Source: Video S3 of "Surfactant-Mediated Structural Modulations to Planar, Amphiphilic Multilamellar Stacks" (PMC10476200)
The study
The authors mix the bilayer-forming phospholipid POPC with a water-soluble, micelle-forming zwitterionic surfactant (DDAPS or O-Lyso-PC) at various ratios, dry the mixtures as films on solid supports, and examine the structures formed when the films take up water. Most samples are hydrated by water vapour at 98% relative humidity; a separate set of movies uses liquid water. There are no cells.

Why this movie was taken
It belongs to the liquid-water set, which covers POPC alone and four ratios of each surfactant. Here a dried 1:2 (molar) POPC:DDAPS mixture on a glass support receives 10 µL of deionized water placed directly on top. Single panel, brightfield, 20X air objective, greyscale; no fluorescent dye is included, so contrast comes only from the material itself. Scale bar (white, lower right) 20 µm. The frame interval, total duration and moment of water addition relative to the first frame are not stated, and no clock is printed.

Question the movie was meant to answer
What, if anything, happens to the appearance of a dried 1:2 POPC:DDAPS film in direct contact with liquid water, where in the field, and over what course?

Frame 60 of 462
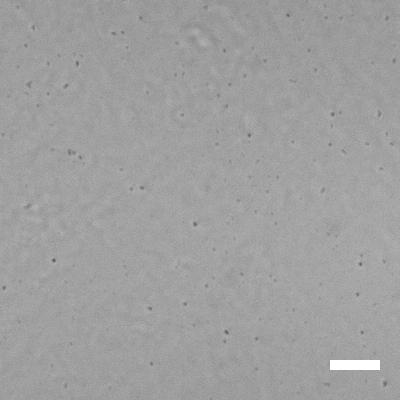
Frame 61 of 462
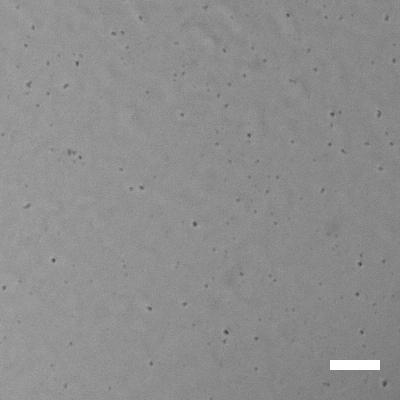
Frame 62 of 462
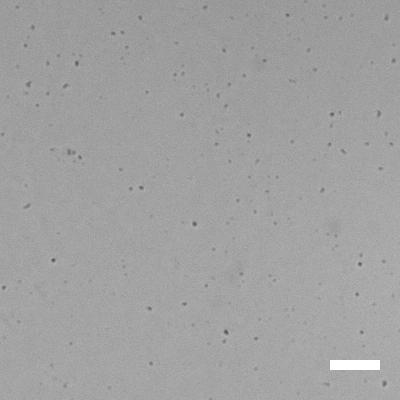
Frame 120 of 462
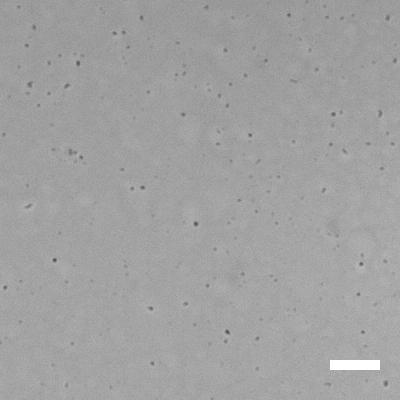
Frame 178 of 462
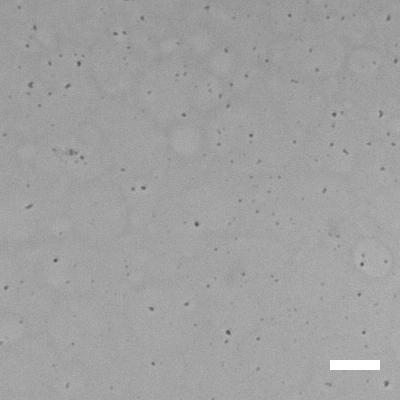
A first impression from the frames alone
Small spots give way to fewer, larger discs packed like a soft foam. Spots about 3–6 µm wide are replaced by discs about 10–25 µm across that meet along dark seams by about frame 160. One disc widens in place from about 7 to 10 µm. Falling number with rising size is coarsening, but no merger is resolved. Fusion, swelling with compression, surfactant-mediated lipid exchange, or droplet coalescence could each produce it. Residual DDAPS would plausibly lower the barrier to fusion, which would make this stage distinct from ordinary film swelling.

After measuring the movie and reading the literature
Tiny spots become a foam of discs
After water reaches a dried lipid and detergent film, a faint carpet of few-micrometre spots gives way within about 40 movie frames to fewer, larger discs packed like a soft foam, most likely giant vesicles that swell and crowd and perhaps merge.

What would prove fusion, a dye-labelled z-series and lipid mixing, cannot be done on this dye-free movie, and the one size-jump test possible came out against it: the right-edge disc went from 11.8 to 11.5 µm across its candidate merger. The claim kept is therefore replacement of small spots by larger discs, in one movie.

When water covers this dried film the sharp flakes vanish, leaving fixed dark specks. A very faint bright texture then rises, visible after contrast enhancement as a carpet of few-micrometre spots that gives way, between about frames 125 and 160, to discs about 10-25 µm wide bounded by dark seams.

Spots under 6 µm fall from about 176 to 118 and discs over 10 µm rise from 1-3 to 12, later 17. At 10 of the 12 large discs of frame 159 the fine texture fell after frame 126, against 46% of 284 control places; resolved spots fell at 7 of 12 and rose at none. Choosing discs by their final size favours smooth cores, so this test is supportive rather than decisive. Fixed specks kept constant contrast over frames 119-159, so the support stayed in focus. A focus jog at frames 166-171 shows that defocus can imitate the coarse spectrum, but it reverses. Other measures were weaker: fine-band power fell only 15%, and autocorrelation hardly changed.

Two small bright bodies disappear beside expanding discs, but no contact-to-union sequence is resolved. Smooth growth and sliding of the right disc suggest swelling and crowding. The best account is ordinary film-hydration growth of giant vesicles or blisters, with merging as a possible contributor. That the discs are vesicles is inferred from thin, closed outlines of bodies lifting later.

The coarsening was seen in none of five other movies opened. POPC alone shows crowded round discs without a small-spot stage, after a stage move, so disc packing does not need surfactant. With one movie per ratio and no clock, no dependence on DDAPS can be claimed.

The source paper does not report this stage in the passages found. It cites the videos for easy dissolution into mixed micelles, and its liquid-water figure, S3, shows only 1:1 mixtures as particulate matter. The nearest paper opened describes bud and foam-like stages before giant vesicles in low-salt film hydration. What remains new is a film with two DDAPS per POPC doing this instead of visibly just dissolving: a new case of a known kind, of modest interest.

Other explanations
Swelling plus crowding, with small blisters squeezed out or lifted out of the focal region and no fusion: about 20% as the sole cause, likely as a contributor. For: smooth growth and sliding of the right disc, slow 10-frame fade of the second candidate, 0 resolved unions. Against: nothing decisive; spot loss at disc sites fits both.
Focus drift of the microscope: about 3% for f119-159. For: the jog mimics the spectral change. Against: constant speck depth and spots lost preferentially at disc sites.
Lipid exchange (Ostwald-like): about 4%. The upper-centre disc shrinks late (10.1 to 8.4 µm), but no paired growth was shown.
Liquid-like droplets coalescing: about 3%. Later bodies have thin closed outlines, but the discs themselves have no membrane label.
Display or compression artefact: <2%; found in independent odd and even frames.

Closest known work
Nearest: PMC12716198 (opened by keyword): hydrating lipid films in low-salt solution gives surface-attached micrometre buds or a foam-like mesophase before giant vesicles, including on glass. Same: film, low salt, bud/foam stage. Differs: no excess micelle-forming surfactant; no frame-by-frame coarsening in the passages read. What is left as new: seeing this stage, with spot-to-disc replacement, in one film with two DDAPS per POPC.
PMC10116648 (opened): bud free-energy model; no DDAPS, no coarsening passage found.
PMC8622294 (opened): natural swelling by water between bilayers; fusion promoted by a low-frequency field step. No surfactant.
PMC6190065 (opened): bilayer sheets on a substrate continuously fuse unless disturbed; electric field, no surfactant.
PMC6381169 (not opened; abstract): C10E3 vesicles turn to sponge droplets on heating; different trigger.

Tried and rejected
Automatic step detection gave 10 events in f64-280, mostly in the late lifting phase; it missed the slower top-disc loss (f233-239), so it neither proves nor excludes mergers. A first hand-picked local test on 4 areas was mixed, with 2 falling clearly, 1 rising then falling and 1 rising; it was replaced by the 12-disc test with controls. Autocorrelation and watershed sizes were insensitive. The automatic upper-centre track failed from a wrong seed, redone in a check and valid only from f148, so the first reader's 7 to 10 µm widening is reproduced only as 8.1 to 10.1 µm. Pattern correlation was not used, since f66 already correlates 0.43 with f159. The first view saturated to white.

